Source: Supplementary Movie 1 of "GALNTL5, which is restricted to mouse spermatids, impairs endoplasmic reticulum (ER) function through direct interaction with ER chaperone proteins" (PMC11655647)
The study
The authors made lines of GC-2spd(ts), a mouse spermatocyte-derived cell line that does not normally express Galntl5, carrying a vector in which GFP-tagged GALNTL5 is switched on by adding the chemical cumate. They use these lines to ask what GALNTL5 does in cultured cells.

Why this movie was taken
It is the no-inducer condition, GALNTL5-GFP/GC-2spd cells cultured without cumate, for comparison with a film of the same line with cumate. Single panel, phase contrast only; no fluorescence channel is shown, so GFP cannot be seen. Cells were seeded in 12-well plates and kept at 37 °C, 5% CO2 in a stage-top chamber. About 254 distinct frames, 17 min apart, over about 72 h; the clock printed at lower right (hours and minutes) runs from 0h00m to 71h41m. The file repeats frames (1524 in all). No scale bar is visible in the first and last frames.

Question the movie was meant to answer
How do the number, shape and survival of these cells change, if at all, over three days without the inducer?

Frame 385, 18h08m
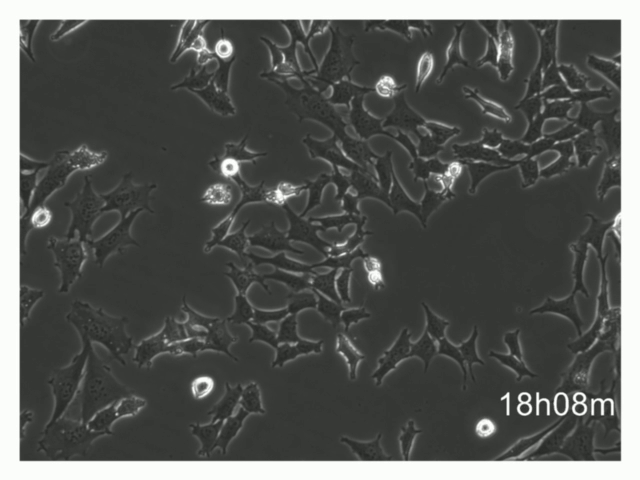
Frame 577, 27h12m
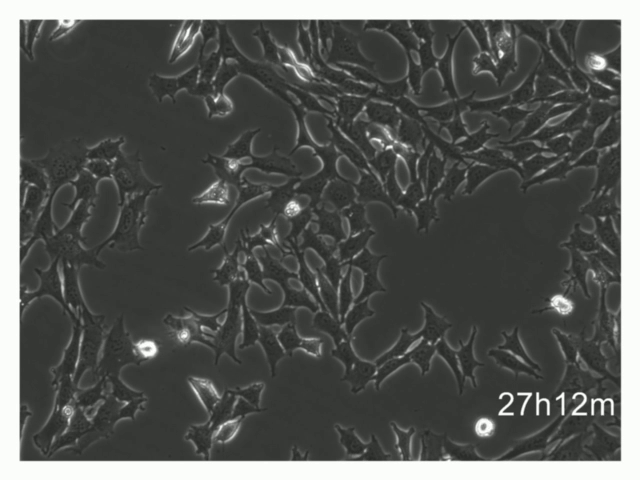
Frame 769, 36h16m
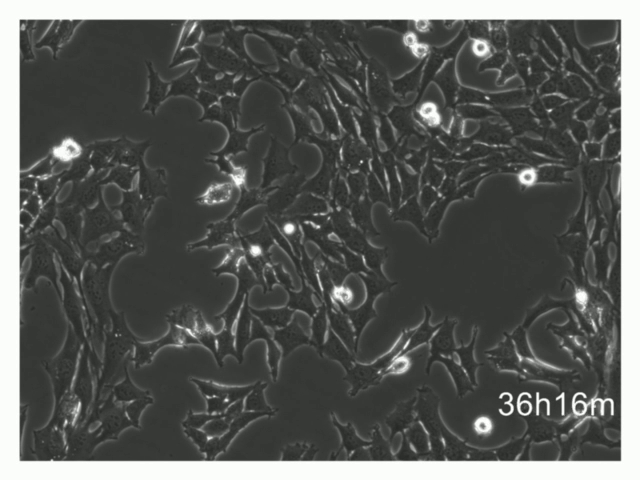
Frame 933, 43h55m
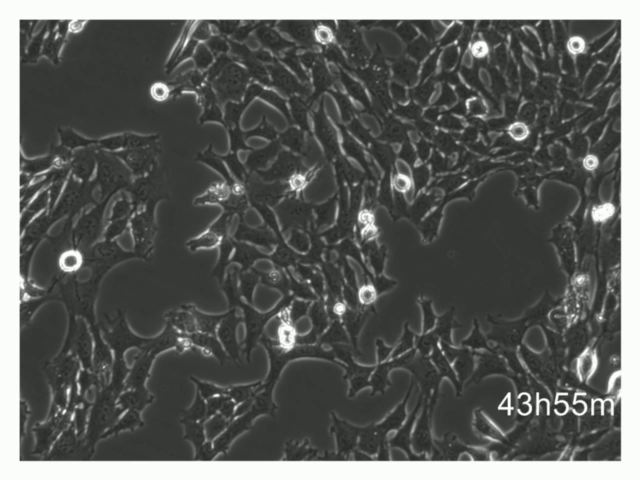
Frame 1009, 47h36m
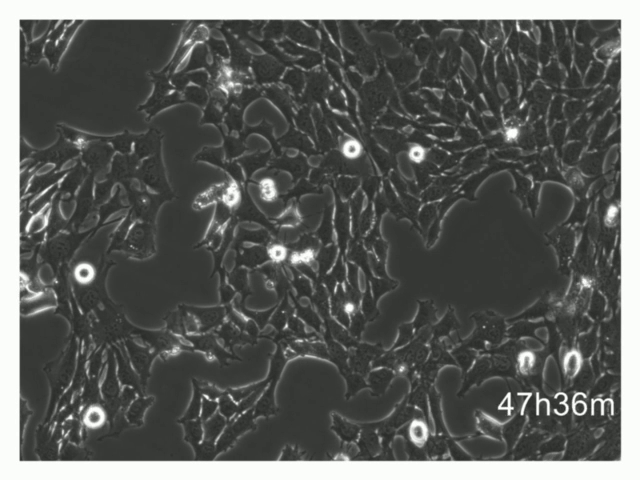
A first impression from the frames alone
One neighbourhood seems to divide in recurring bursts about one cell cycle apart. Seen: in the isolated lower chain, two separated cells are round at 12h11m and two more at 14h10m. About four cells are round in the same area at 38h49m, and five or more at 59h30m to 60h38m. In between, the sampled frames show mostly spread cells there. The spacing is roughly 25 h, then 21 h. Established: sister and cousin cells often inherit similar cycle lengths. Inference: this chain may be a small clone that stays partly in phase for about three generations, giving an internal estimate of uninduced cycle time. The notes describe single bursts but not their return at the same site. Incoming cells and gap-edge effects could also contribute.

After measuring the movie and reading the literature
Four neighbours divide together; their daughters drift apart
Four neighbouring cells divided within about three hours of each other, but the next divisions among their daughters that could be followed were spread over at least ten hours, so three repeating bursts from one clone are not supported.

The decisive test of three repeating bursts, lineage tracing from 10 to 62 h, could not be completed: cells cannot be followed through the closed layer at 48-58 h. The third burst therefore has no lineage link to the first.

What is seen is simpler. The lower chain starts as four cells, and 4 of 4 divide between 12h28 and 15h35. The left two pull in together and split in the same frame. Early groups this tight are more common than chance across the field (28 against 18.8, p=0.002, at a scale chosen from this chain). They may be two sister pairs, but their births precede the film.

Of the eight daughters, 4 were followed securely and 2 probably to their next split. One A daughter divides at 35h42; its sister begins rounding an hour after the first did but stays round for about four hours. A D daughter divides at 39h06. The two B daughters round in the same frame, side by side, and split about 40h14-40h31. A probable C daughter waits until 46h11. Cycles run about 23 to 31 h; the 3 h spread becomes at least 10.5 h if that C daughter is right, and about 5 h on secure cells alone. The four round cells at 38h49 are staggered mitoses overlapping in one frame.

The 58-63 h group is a mixture: a cell that blebs as if dying, a large slow divider, and neighbours. The site itself is not exceptional: 4 of 42 equal boxes are as rhythmic.

In the whole film, events under 50 px apart are too common at 22-30 h (403 against 345-360) and too rare at 12-20 h (344 against 384-400), under a null that keeps all event times, and the pattern remains without the chain. This fits daughters staying near their birthplace. The excess is small, about 12-17%, and only about 22-24 of 32 audited events were clear mitoses. It was not seen in 0 of 2 other movies measured, which had little power. Near-simultaneous neighbours were not in excess (90 against 103), though the detector handles touching cells badly. Events also cluster in time across the field, so a shared timing influence is not excluded. Cause is untested.

The paper reports only normal proliferation and shows first and last frames. Sister and cousin similarity in cycle length is well documented. What remains is a rough cycle time for this line.

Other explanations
1. One clone in phase for three generations: about 7%. For: 4 of 4 synchronous founders; synchronous B1/B2; early four-event groups more common than chance (28 against 18.8). Against: 3.1 h spread grows to at least 10.5 h (with the probable C daughter); wave 3 has 0 lineage links, a death and a slow large cell.
2. Chance overlap plus choosing the site after the fact: about 60% that it explains why this site stood out. For: 4 of 42 boxes as rhythmic; more cells give more round cells late. Against: p=0.0025 for this box alone.
3. Incoming cells: one rounded neighbour seen joining by 33h43 and flat cells entering from below at about 39-41 h; likely but uncounted for wave 3.
4. Gap-edge effect or neighbours triggering each other: under 10%, not directly tested. Near pairs under 1.5 h apart: 90 against 103 expected (z -1.5). Weak negative, because the detector merges touching cells and the cleaning step removes some such pairs. The early four-event excess points the other way.
5. Whole-culture timing: cannot be fully excluded. Pairs 100-200 px apart within 2 h exceed the jitter null (z 4.3), so events cluster in time field-wide. It does not explain the near-only 22-30 h excess, which survives a null that keeps all event times; at 100-200 px there is no clear excess at those lags.
6. Repeated frames or splicing: excluded for the chain views.

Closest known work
Nearest opened: PMC7018508 (passages), Kuchen et al. 2020: deep lineage trees in neuroblastoma and mouse ES cells; cycle lengths correlate in sisters, first and second cousins, not explained by spatial inhomogeneity. Same phenomenon, far larger and quantitative; differs in cell type.
PMC6299096 (passages): interdivision-time correlation 0.73 in sisters (80 pairs), 0.34 in cousins (46 pairs), colon cancer cells.
PMC12271079 (passages): summarises and models high sister, lower cousin correlation.
PMC2010114 (passages): time-lapse pedigrees and cycle times by generation, mouse osteosarcoma.
PMC9822260, PMC12002663: search openings only.
Left as new: rough cycle times from 4 secure and 2 probable GC-2spd daughters, and a weak local mitotic echo in one film. One search found no GC-2spd lineage-timing paper, which is not exhaustive.

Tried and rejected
Laplacian spot detector missed large ring cells; replaced. Chain-box rhythm score rejected as evidence since 4 of 42 boxes match it. Full permutation exaggerated the echo (z 5.2). The +/-6 h jitter null blurs field-wide timing (z 4.3 at 100-200 px, 0-2 h), so shuffling positions within time blocks is now preferred. Frame-difference sampling failed for Movies 2 and 3; regular sampling used for Movie 2. Tracing chain cells through 48-58 h abandoned. No repeat in Movies 2 and 4, with low power.

